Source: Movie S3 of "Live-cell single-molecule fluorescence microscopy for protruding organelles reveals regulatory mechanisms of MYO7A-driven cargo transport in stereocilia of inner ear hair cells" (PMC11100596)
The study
The authors use a dual-view light-sheet microscope (diSPIM) at 37°C to follow single protein molecules in stereocilia, the F-actin protrusions on the apical surface of hair cells, in cultured neonatal mouse vestibular epithelia, and study the behaviour of the unconventional myosin MYO7A.

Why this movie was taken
A P2 vestibular hair cell expresses HaloTag-MYO7A-HMM-FKBP, a tail-less motor-and-neck fragment that can be paired into dimers by the ligand AP20187 (200 nM, added before imaging). Only a small portion of molecules is labelled, with 0.3 nM JFX554 HaloTag ligand. Single panel, single plane, inverted grey (dark is signal); one frame per second, 100 ms exposure, clock 0 to 179 s. Magenta circles mark molecules selected by the authors. Scale bar 5 µm.

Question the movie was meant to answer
How do individual labelled MYO7A-HMM molecules behave in stereocilia over time when the dimerizer is present?

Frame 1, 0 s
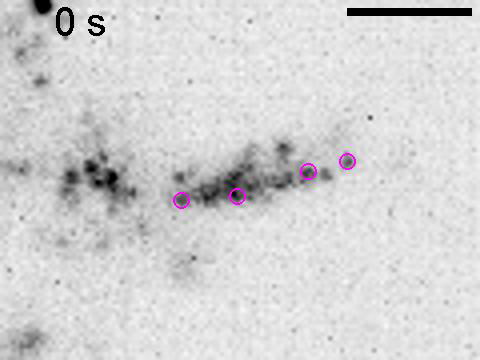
The vestibular hair cell senses head movement with a bundle of stereocilia, membrane-covered protrusions packed with parallel actin filaments whose barbed ends point to the tips. In other work on utricle hair cells, these cores are stable, with actin renewed only at the distal tips (PMC4411292). The labelled molecule here is most likely HaloTag-actin, the study's control for a protein built into that core, rather than a MYO7A motor: its sparse signal in the cell body fits very dilute labelling (0.01 nM dye). Actin that has joined a filament should stay still until its dye bleaches or goes dark, whereas free actin should move away within a second. This baseline is needed before any motor's movement in the bundle can be trusted.

At 0 s, labelled actin already occupies the bundle, in an elongated array about 7 µm long. A separate cluster of puncta probably lies in or near the apical cell body, which would put the stereocilia tips at the opposite, sparser end. The four selected molecules sit near the presumed base, within the crowded shaft region and toward the distal end, where puncta are easiest to resolve. Only a small fraction of actin carries dye, so each spot samples a much denser filament core, and one frame cannot show whether it is bound.

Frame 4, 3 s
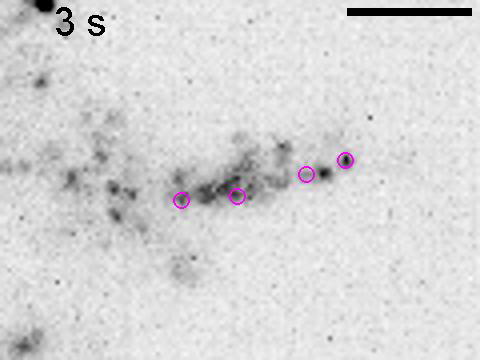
Within the stereocilia, the selected actin molecules mostly hold their positions over these 3 s. The ones near the presumed base and in the crowded shaft do not visibly shift, and the most distal one moves less than about 0.1 µm. This fits actin subunits locked into filaments of the core, since free diffusion would be expected to scatter or blur them within a second. Actin is known to stop diffusing once assembled, which is what makes single labelled subunits readable as fixed speckles (PMC5539652).

The third molecule dims sharply between 1 and 2 s and remains only a faint trace. Bleaching, a dark dye state or leaving the plane are more likely than release from a stable core, and its small apparent basal shift is unreliable. Meanwhile the most distal spot and its unmarked neighbour strengthen, perhaps because they come into better focus.

In the presumed apical cell body, puncta rearrange every second, and a dense mass seen at 2 s is gone at 3 s. Some are probably actin not built into stable filaments; the densest may be mobile compartments or clusters crossing the plane.

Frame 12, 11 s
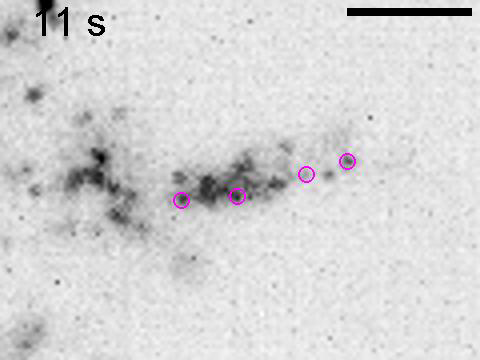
The selected actin molecules still look fixed in the stereocilia: the basal, shaft and faint third positions stay put to within what can be resolved, and the most distal molecule shifts only about 0.1 µm over 8 s. Holding for 11 s strengthens the case that the basal, shaft and distal molecules are part of the filament core. Net treadmilling would not be seen on this scale, because even renewal of the whole core in a day, the fast rate proposed by older models, would move a subunit by only about a nanometre in this time.

The distal spot fades by 4 s and partly recovers by 10 s, so its earlier strengthening was transient and probably reflects blinking or focus. Its unmarked neighbour dims and lies about 0.2 µm tipward, too faint to count as movement.

In the presumed cell body, puncta regroup into a dense, branched cluster by 11 s, while the bundle keeps its overall layout. Labelled material there is probably free or carried on mobile compartments, unlike the actin held in the bundle.

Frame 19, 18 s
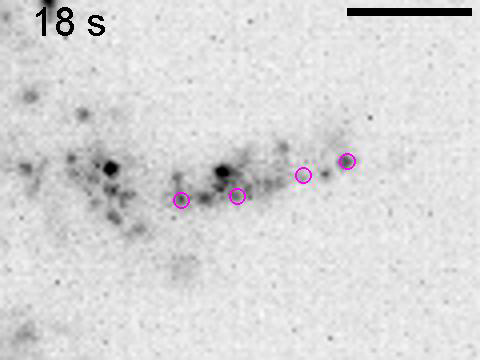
The selected actin molecules remain fixed, while denser bodies around them move much faster. The basal molecule fades and returns several times, strongest at 14 and 18 s, always at the same place. This favours blinking or focus changes over loss from the filament. The shaft molecule stays in register but is weak by 18 s. The most distal one holds position.

The unmarked neighbour slips about 0.15 µm toward the base, undoing much of its earlier tipward shift, so both look like jitter in a weak spot. The faint third position shifts similarly and remains unreliable.

In the crowded shaft, a dense spot stands out at 16 s and lies about 0.6 µm tipward by 18 s. If it is one object, it is not anchored in the core. It could be unpolymerized actin in a cluster, or a compartment, so some of this region may be apical cytoplasm rather than stereocilia. The branched cell-body cluster disperses, and a compact spot condenses there by 18 s.

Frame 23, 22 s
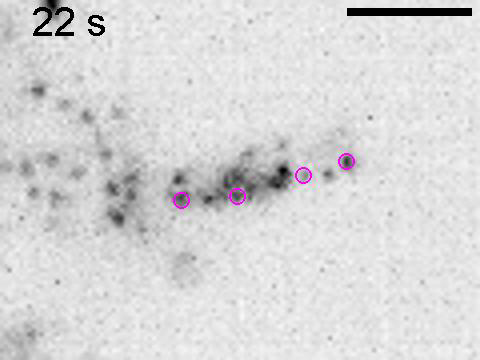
The selected actin molecules remain fixed in the stereocilia, as expected for subunits of a stable core. The shaft molecule, weak at 18 s, recovers from 19 s in the same place, so permanent bleaching now looks less likely, although light from the crowded surroundings may contribute. The basal and most distal molecules weaken at 20 s and strengthen again by 22 s without a clear shift. Because they dim together, a slight focus change may explain it better than separate losses. The third position stays faint. The unmarked neighbour fades and returns about 0.1 µm tipward, still within its earlier jitter.

The dense shaft body weakens at 19 s, is compact again at 20 s and loosens by 21 s. At 22 s a dense pair appears almost 2 µm tipward. That is far too fast for anything fixed to the core, so it is probably a different mobile body entering the plane. In the presumed cell body, the compact spot is gone by 19 s and smaller puncta keep rearranging.

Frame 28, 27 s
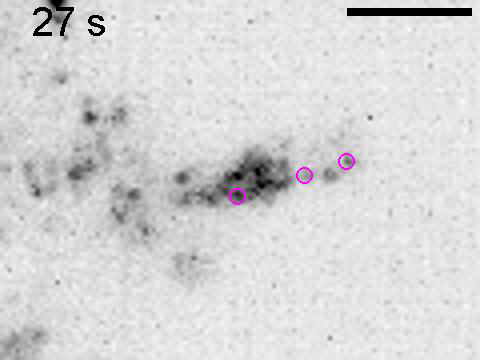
The basal actin molecule reaches the end of its marked track, the first selected molecule to do so. It dims at 23 s, stays weak, shows slightly more signal at 26 s, and by 27 s has no distinct spot and is no longer marked. The unmarked punctum beside it persists, so a general focus change is unlikely to explain the loss. Bleaching or a dark dye state fits best, because actin in the core is not expected to leave within half a minute; diffuse signal now covers the site. It held one place for about 26 s, which is then a minimum time for its stay in the filament.

The shaft molecule stays put and looks stronger at 26–27 s, though dense material around it probably adds light. The distal molecule weakens but does not move. The faint third position and the unmarked neighbour drift tipward by only about 0.1 µm or less, within earlier jitter.

Dense bodies in the shaft regroup every second and fill it more broadly by 27 s, so some label there is mobile and not built into the core.

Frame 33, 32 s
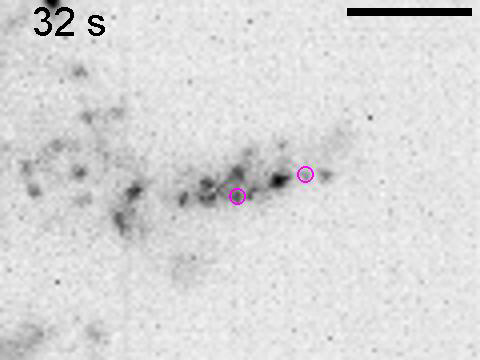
The most distal actin molecule is the second selected molecule to end its track: it is distinct at 28 s, then gone and unmarked at 29 s. Its neighbour strengthens in that same second, so a general focus loss is unlikely. Such a loss in one step, after about 28 s at one site, is the signature expected of a single dye bleaching or going dark on a subunit still held in the core. The unmarked punctum beside the basal site goes the same way, strong at 27 s and gone at 28 s.

At the basal site, a spot returns within about 0.15 µm of its old place at 28 s and again at 32 s. The molecule that lost its mark may therefore have blinked rather than bleached, though spill-over from the shaft could contribute.

The shaft molecule stays put as the dense material around it thins. The third molecule briefly strengthens at 28 s, then fades in place. The unmarked neighbour ends about 0.2 µm toward the base, again jitter.

Dense bodies still appear and vanish within seconds, in the shaft at 28 s and the presumed cell body at 29 s.

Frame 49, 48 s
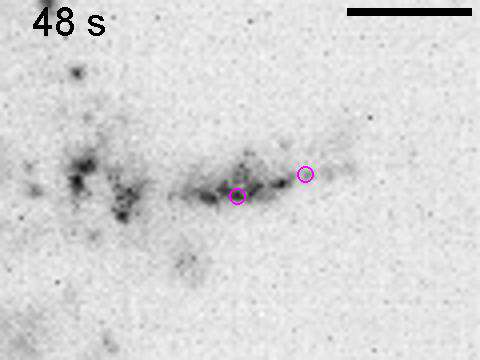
Two selected actin molecules, the shaft molecule and the faint third one, stay fixed in the stereocilia, with no visible shift over these 16 s. The basal site drops to background at 33 s and stays there, so whatever signal had returned to it is now lost in one step, as expected for a bleached dye.

The third molecule becomes distinct at 43 s in its old place, then fades by 45 s. Its early dimming therefore looks less like permanent bleaching and more like a dye returning from a dark state, though a passing labelled molecule could have paused at the same site. Its unmarked neighbour and much of the shaft also strengthen at 43 s, so a small focus shift probably contributes. The neighbour is barely visible by 48 s. The shaft molecule is again strong, but dense surroundings make it hard to follow as one molecule.

In the presumed cell body, a dense cluster at 40 s breaks up by 43 s, and two new clusters build by 48 s, again suggesting mobile material. One compact body farther from the bundle strengthens and stays put, so not all of these structures are mobile.

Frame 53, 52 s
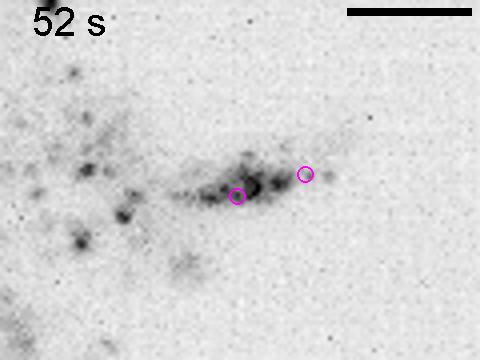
Two selected actin molecules remain fixed in the stereocilia, now for 52 s from the start of the movie. The shaft molecule dims at 49 s, is strong again at 50 s and weakens by 52 s, always in the same place. The surrounding shaft signal thins in the same second as the first dimming, so crowding or focus probably contributes, and its brightness cannot prove that one dye is followed throughout. The third molecule stays faint. Its unmarked neighbour returns at 49 s and persists close to its old site, fitting blinking of a subunit that never left the filament.

By 52 s a dense, roughly ring-shaped body appears tipward of the shaft molecule. It could be a compartment with label around its edge, but one frame cannot show this.

In the presumed cell body, the two clusters thin out but leave compact bodies that hold position while another enters at 51 s. This qualifies the earlier picture of constant rearrangement: some labelled structures are probably anchored while others pass around them.

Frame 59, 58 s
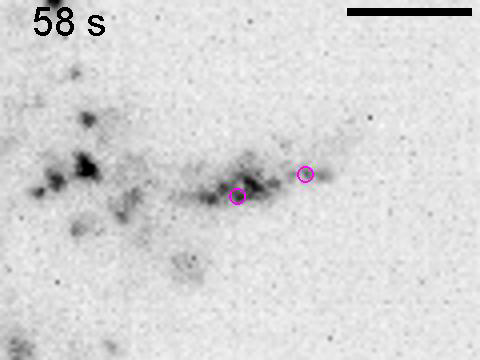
Two selected actin molecules still show no travel after 58 s, as expected for subunits of the stereocilia's core. The shaft molecule holds its site, but dense surroundings still make it uncertain that one dye is followed. The third site becomes much stronger at 53 s, then is almost blank at 54 s and returns only faintly. Its neighbour stays faintly visible at 53–54 s, so focus alone is unlikely to explain the pulse. Unincorporated labelled actin or a compartment pausing there for under a second, or blinking, would fit. The neighbour ends about 0.2 µm toward the base, within the scatter of a weak spot.

The ring-shaped body seen at 52 s does not keep that form, so it was probably a chance grouping of spots.

In the presumed cell body, the central body loosens at 54–55 s and condenses again. A dense body 1.3 µm away at 57 s is gone at 58 s, just as the central one enlarges. They may have met, at about 1 µm/s, a speed typical of microtubule-based transport elsewhere, though one could simply have left the plane.

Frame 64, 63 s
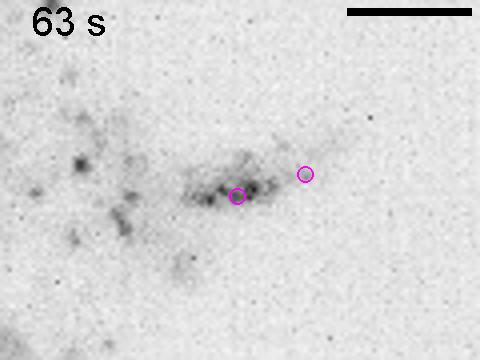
Two selected actin molecules remain fixed in the stereocilia through 63 s. The shaft molecule stays at its site but weakens at 62–63 s as the surrounding signal thins, so crowding or focus again limits what its intensity says about a single dye.

The third site brightens at 59 s, then drops to a faint trace. Its unmarked neighbour does roughly the opposite, nearly vanishing at 59 s and returning weakly at 60 s, so a shared focus change cannot explain both. Independent blinking of two fixed dyes is most likely; unincorporated label pausing at one of the sites would also fit.

In the presumed cell body, the large central body breaks into weaker puncta by 59 s, so the meeting suggested at 58 s was not a lasting fusion. It regroups at 60 s, loosens, and is one compact spot at 63 s. A second cluster nearer the bundle builds at 60–61 s, then thins. A separate compact body holds its place through 62 s but nearly fades at 63 s, so it may be anchored yet slip out of the plane.

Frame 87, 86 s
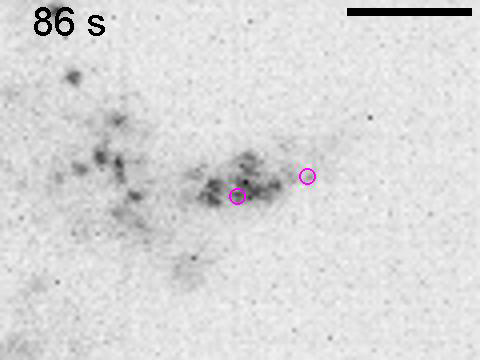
Two selected actin molecules remain fixed through 86 s. The shaft molecule keeps its site to within about 0.1 µm, a steadiness expected of actin in the core, and its signal weakens only at the end, by about a third at 86 s. Crowding still leaves open whether one dye is followed throughout. The third site ends about 0.1 µm away; the bundle as a whole shifts slightly tipward by a similar amount, so this is not travel along the core. That site pulses again for single seconds at 78 and 83 s.

A faint spot lies tipward of the third site at 71 s, and a dense body sits about 1.1 µm tipward at 73–75 s before it vanishes at 76 s. A subunit of the core could not move like this, so unincorporated label or a compartment crossing the plane is more likely. Such passages could explain some of the site's pulses.

In the presumed cell body, many puncta fade at 71 s while the shaft stays strong. A compact body then holds one place from 74 to 82 s, again suggesting anchored as well as mobile structures.

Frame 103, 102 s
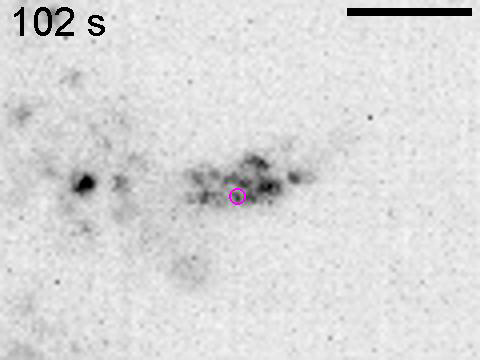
The third actin site becomes the third selected track to end, leaving only the shaft molecule marked. The site is faint through 94 s, strengthens at 97 s, weakens by 99 s, brightens once more at 101 s in its last marked second, and is unmarked at 102 s. A dense spot then lies about 0.5 µm toward the base, with weak signal reaching back to the old site. A subunit of the core could not jump that far, so a passing body or a separate molecule is more likely. Bleaching or a dark state could have ended the track. The site stayed in use for about 101 s, but its repeated pulses make one continuously bright dye doubtful.

The shaft molecule keeps its place, further evidence that actin in the core is held.

In the presumed cell body, clusters form and disperse until a very dense body appears at 102 s, where puncta also gathered at 94 and 97 s. It may be a recurrent meeting point for mobile structures. One outlying body, stationary through 97 s, then fades in place.

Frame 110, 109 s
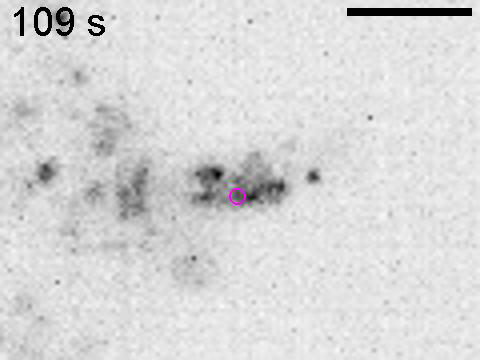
The shaft actin molecule, the last one selected, keeps its site through 109 s. Its signal varies from second to second beside a denser band of puncta, so following one dye remains uncertain.

A compact body is strong by 104 s within about 0.1 µm of the old third site and persists to 109 s, drifting tipward by only 0.1–0.2 µm. The bundle itself shifts slightly in that direction, so the spot is probably held in place. It could be the same site's dye returning from a dark state, a newly captured label, or, since it is about twice as bright as the lost distal molecule, more than one dye. An unmarked punctum across the shaft also stays within about 0.1 µm from 103 to 109 s, another sign of fixed actin. Nearby, another dense body strengthens at 103–104 s and is gone by 106 s.

In the presumed cell body, the very dense body of 102 s shrinks to a small punctum within a second, and the next cluster forms about 0.7 µm away at 106 s. This weakens the idea of a fixed meeting point. Separate puncta follow at 107 s, then broad, blurred patches by 109 s, probably mobile label crossing the plane.

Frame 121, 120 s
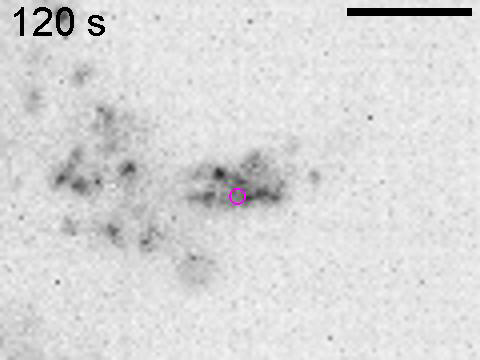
The shaft site, the last one selected, keeps its mark through 120 s, but its signal falls to roughly a third of its early strength from about 114 s while other puncta beside it stay visible. The labelled subunit may have bleached or gone dark here, with light from the crowded surroundings filling the site. The persistent punctum across the shaft, by contrast, stays strong and holds its place to within about 0.1 µm.

The compact unmarked body near the old third site holds position, is especially strong at 113 s, then is lost in one step between 115 and 116 s while much of the shaft stays visible, so a general focus change is unlikely. It had lasted about 12 s from 104 s. A faint spot is back at nearly the same place at 117 and 120 s. Blinking of label still fixed there fits best; release followed by new label arriving is possible.

In the presumed cell body, an outlying body at 109 s and a smaller one about 1 µm nearer the bundle at 111 s could be one compartment moving at roughly 0.5 µm/s. Signal there turns diffuse by 116 s, then separate puncta reappear by 120 s, probably as labelled structures move through the plane.

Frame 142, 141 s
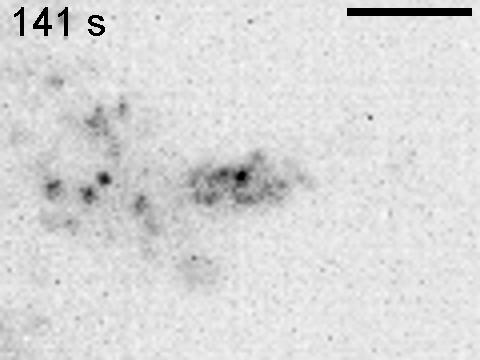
The shaft actin site, the last one selected, reaches the end of its track: it is still marked in place at 138 s and unmarked at 139 s. Its weak signal partly recovers from about 127 s, still in the same place, so it used one site for about 138 s with almost no net shift. No sharp drop marks its end; it fades into the crowd as the whole shaft weakens from about 130 s. Bleaching or a dark state is likely, but one continuously bright dye is not shown.

The clearest case of fixed actin is the unmarked spot on the other side of the shaft, which stays put from 120 to 138 s. At 140–141 s a much denser body lies tipward of it, by about 0.8 µm at 141 s, with weaker signal left behind. A core subunit could not move so far in a few seconds, so it is probably a separate mobile body.

In the presumed cell body, one compact body holds position from 127 to 130 s as its surroundings fade, and three strong ones are present by 141 s, probably as labelled structures return to the plane.

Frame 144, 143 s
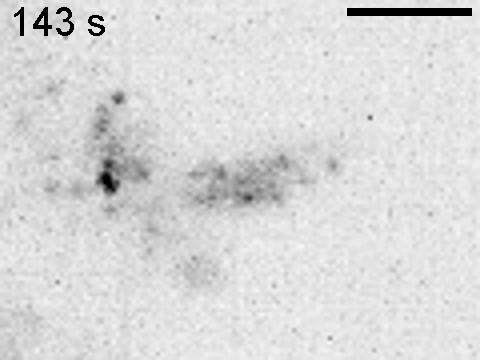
The stereocilia no longer contain any selected actin molecules, but unmarked ones still occupy the bundle. In the shaft, the very dense body seen at 141 s is gone within a second, while a weaker spot returns about 0.8 µm toward the base, close to the long-lasting unmarked site, and fades by 143 s. This supports the view that the dense body was a separate, passing object while the fixed label stayed behind. A distinct spot appears beyond the crowded distal end at 143 s with no precursor nearby. A dye may have left a dark state there or come into focus. New actin joining a filament at a tip, where other work places turnover, is possible but one second of signal cannot show it.

In the presumed cell body, two of the three strong bodies disappear at 142 s as the third intensifies in place. By 143 s it has enlarged, with a smaller spot beside it and a trail of puncta leading away. An anchored compartment gathering others could explain this, but the lost pair may simply have left the plane.

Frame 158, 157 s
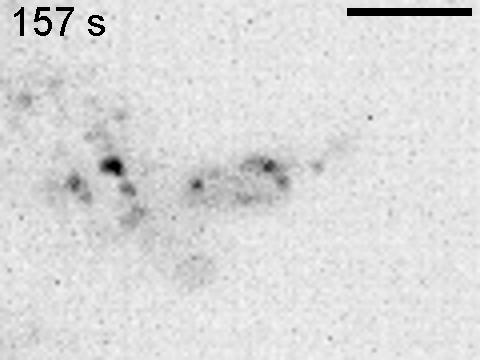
The stereocilia keep labelled actin, but their pattern changes late. From 143 to 152 s many small puncta fill the shaft, fitting subunits at many positions along the filament cores. By 155–157 s the middle of the shaft pales and a few dense bodies stand out. One body at 155 s and another about 1.4 µm tipward at 157 s would need roughly 0.7 µm/s if they are one object, impossible for actin fixed in the core, so a mobile body or separate objects are more likely. A weaker punctum along one side of the shaft recurs close to its 143 s place, as fixed actin would. The distal spot is gone by 145 s, so it was brief. A faint streak beyond the distal end becomes easier to see by 155–157 s and may be a taller stereocilium lying partly in the plane.

In the presumed cell body, the dense body loosens at 145 s, then stays within about 0.2 µm from 150 to 157 s while neighbours rearrange. This favours an anchored structure, with others passing around it.

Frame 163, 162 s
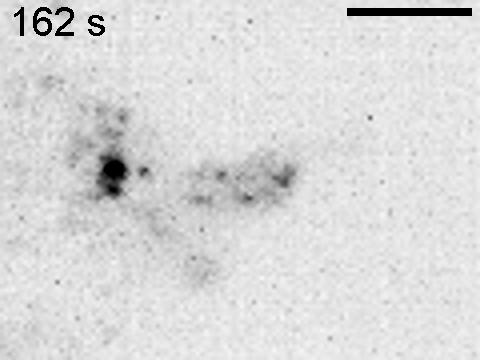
The stereocilia still hold labelled actin at particular sites. A punctum at the distal edge of the shaft and a smaller one along its side persist to 162 s within about 0.2 µm, again as expected for subunits of a stable core. The dense basal shaft body vanishes at 158 s, like a passing object; the distal one returns weakly in place at 159–160 s, so it may instead be label that stayed there and blinked or shifted focus.

Beyond the shaft, puncta line up along the faint streak, supporting the idea that it is a stereocilium. One site near its start recurs and is strongest at 161 s. Site and streak are both nearly lost at 162 s, so that stereocilium probably left the plane, though bleaching could contribute.

In the presumed cell body, the anchored structure keeps its place while neighbours come and go, then enlarges abruptly at 162 s with a second body beside it. Labelled compartments probably gathered there, or more of a cluster entered the plane.

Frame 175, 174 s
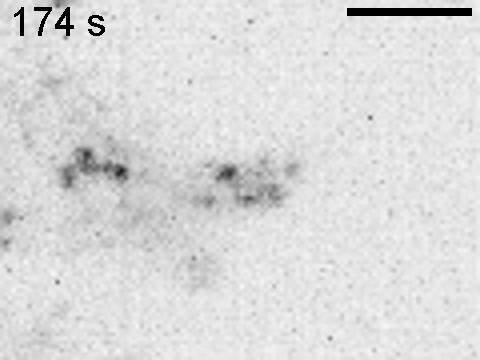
The stereocilia keep labelled actin at recurring sites. The punctum along the side of the shaft ends within 0.1 µm of its 162 s place, and one nearer the base also recurs, fitting actin held in the core with dyes that blink. The distal-edge site lasts to 172 s and then weakens, by bleaching, a dark state or focus. In the upper shaft, a dense spot at 172 s and another about 0.5 µm basal at 174 s would need roughly 0.25 µm/s if they are one object, far too fast for a core subunit, so they are probably different spots.

Signal beyond the distal end reappears at 164 and 168 s, so the stereocilium thought to have left the plane at 162 s was lost only briefly.

In the presumed cell body, the enlarged body becomes a chain of smaller ones by 164 s, then turns compact, elongated and branched, yet keeps signal within about 0.4 µm of its old place. The anchored structure is therefore probably several compartments held loosely together, with others passing.

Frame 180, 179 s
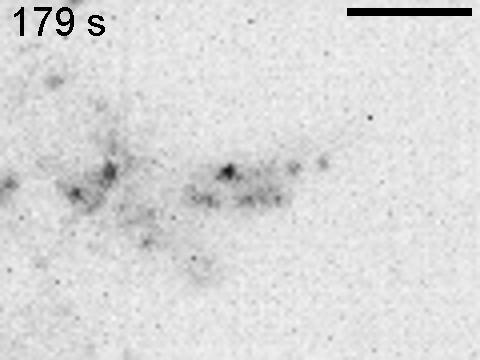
The stereocilia end the movie with labelled actin still at fixed sites. The dense upper-shaft spot stays within about 0.1 µm from 174 to 179 s, so the basal jump suggested at 174 s was probably two separate objects, and this one may be label built into the core. The puncta along the opposite side also persist.

Beyond the distal end, one spot holds its place while another lies about 0.5 µm tipward at 178 s and 1.2 µm tipward at 179 s. If it is one molecule, roughly 0.6 µm/s cannot be actin in a filament. Unincorporated actin diffusing along a stereocilium, or separate spots, fit better.

In the presumed cell body, the cluster compacts at 175 s, splits by 177 s, concentrates about 1.3 µm away at 178 s and forms two bodies by 179 s, which weakens the case for even loose anchoring.

Overall, well-resolved actin molecules stay put and then disappear, often in a single second, which is how a protein bound to the core should look. Three minutes is far too short to detect slow filament turnover, and single-plane crowding limits the reading in the shaft.

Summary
Stereocilia are protrusions filled with parallel actin filaments whose barbed ends point toward the tips. The labelled protein here is most likely HaloTag-actin, the study's control for a protein bound to that filament core, not a MYO7A motor: the selected molecules stay still and vanish, and the cell body is only sparsely labelled. The basal molecule was unmarked by 27 s, the most distal by 29 s, the third by 102 s and the shaft one by 139 s. The distal molecule disappeared within one second, as a single dye does when it bleaches or goes dark, and so did unmarked puncta at 28 and 116 s. The third site pulsed repeatedly, and the shaft site weakened from about 114 s before partly recovering. An unmarked punctum across the shaft held one place from about 103 to 138 s. The bundle signal fell by roughly half over the movie, through bleaching, focus or a slow shift of the tissue. Denser bodies in the presumed apical cell body and sometimes in the shaft regrouped within seconds, so not all label is fixed.

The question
The question as posed, how dimerized MYO7A-HMM behaves, is probably not what this movie tests. As an actin control it answers well: a core-bound protein keeps its place until its dye is lost. The basal and shaft marks did not move, the distal one moved about 0.1 µm and the third about 0.25 µm. This gives the baseline for judging motor movement, and agrees with stable cores that renew actin only at their tips (PMC4411292). Dye loss gives only minimum binding times, and blinking makes them less exact. Even the 24–48 h core renewal proposed by older models would move actin by only about 10 nm in 138 s, so slow treadmilling is not tested. Crowding makes the shaft track the least certain.

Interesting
1. The third site faded and brightened repeatedly, notably at 43, 53, 59, 78, 83, 97 and 101 s, and a brighter spot then held almost the same place from 104 to 115 s. One fixed dye blinking, or other label pausing there, could explain this. Confidence in either is low to moderate. Fixed cells imaged the same way would show how much is dye blinking.

2. Dense bodies formed and vanished within seconds in the presumed cell body, sometimes suggesting movement near 0.5–1 µm/s. They may be unpolymerized actin in clusters, or vesicles carrying label or free dye. Mobility is moderately likely, identity uncertain. Volumetric imaging with organelle markers, dye-only cells and nocodazole would test this.

3. Beyond the distal end, a spot appeared 0.5 µm and then 1.2 µm from a stationary one at 178 and 179 s. Unincorporated actin diffusing within a stereocilium, or separate spots, could explain this. Confidence that it is one molecule is low. Faster imaging and an actin mutant that cannot polymerize would help.

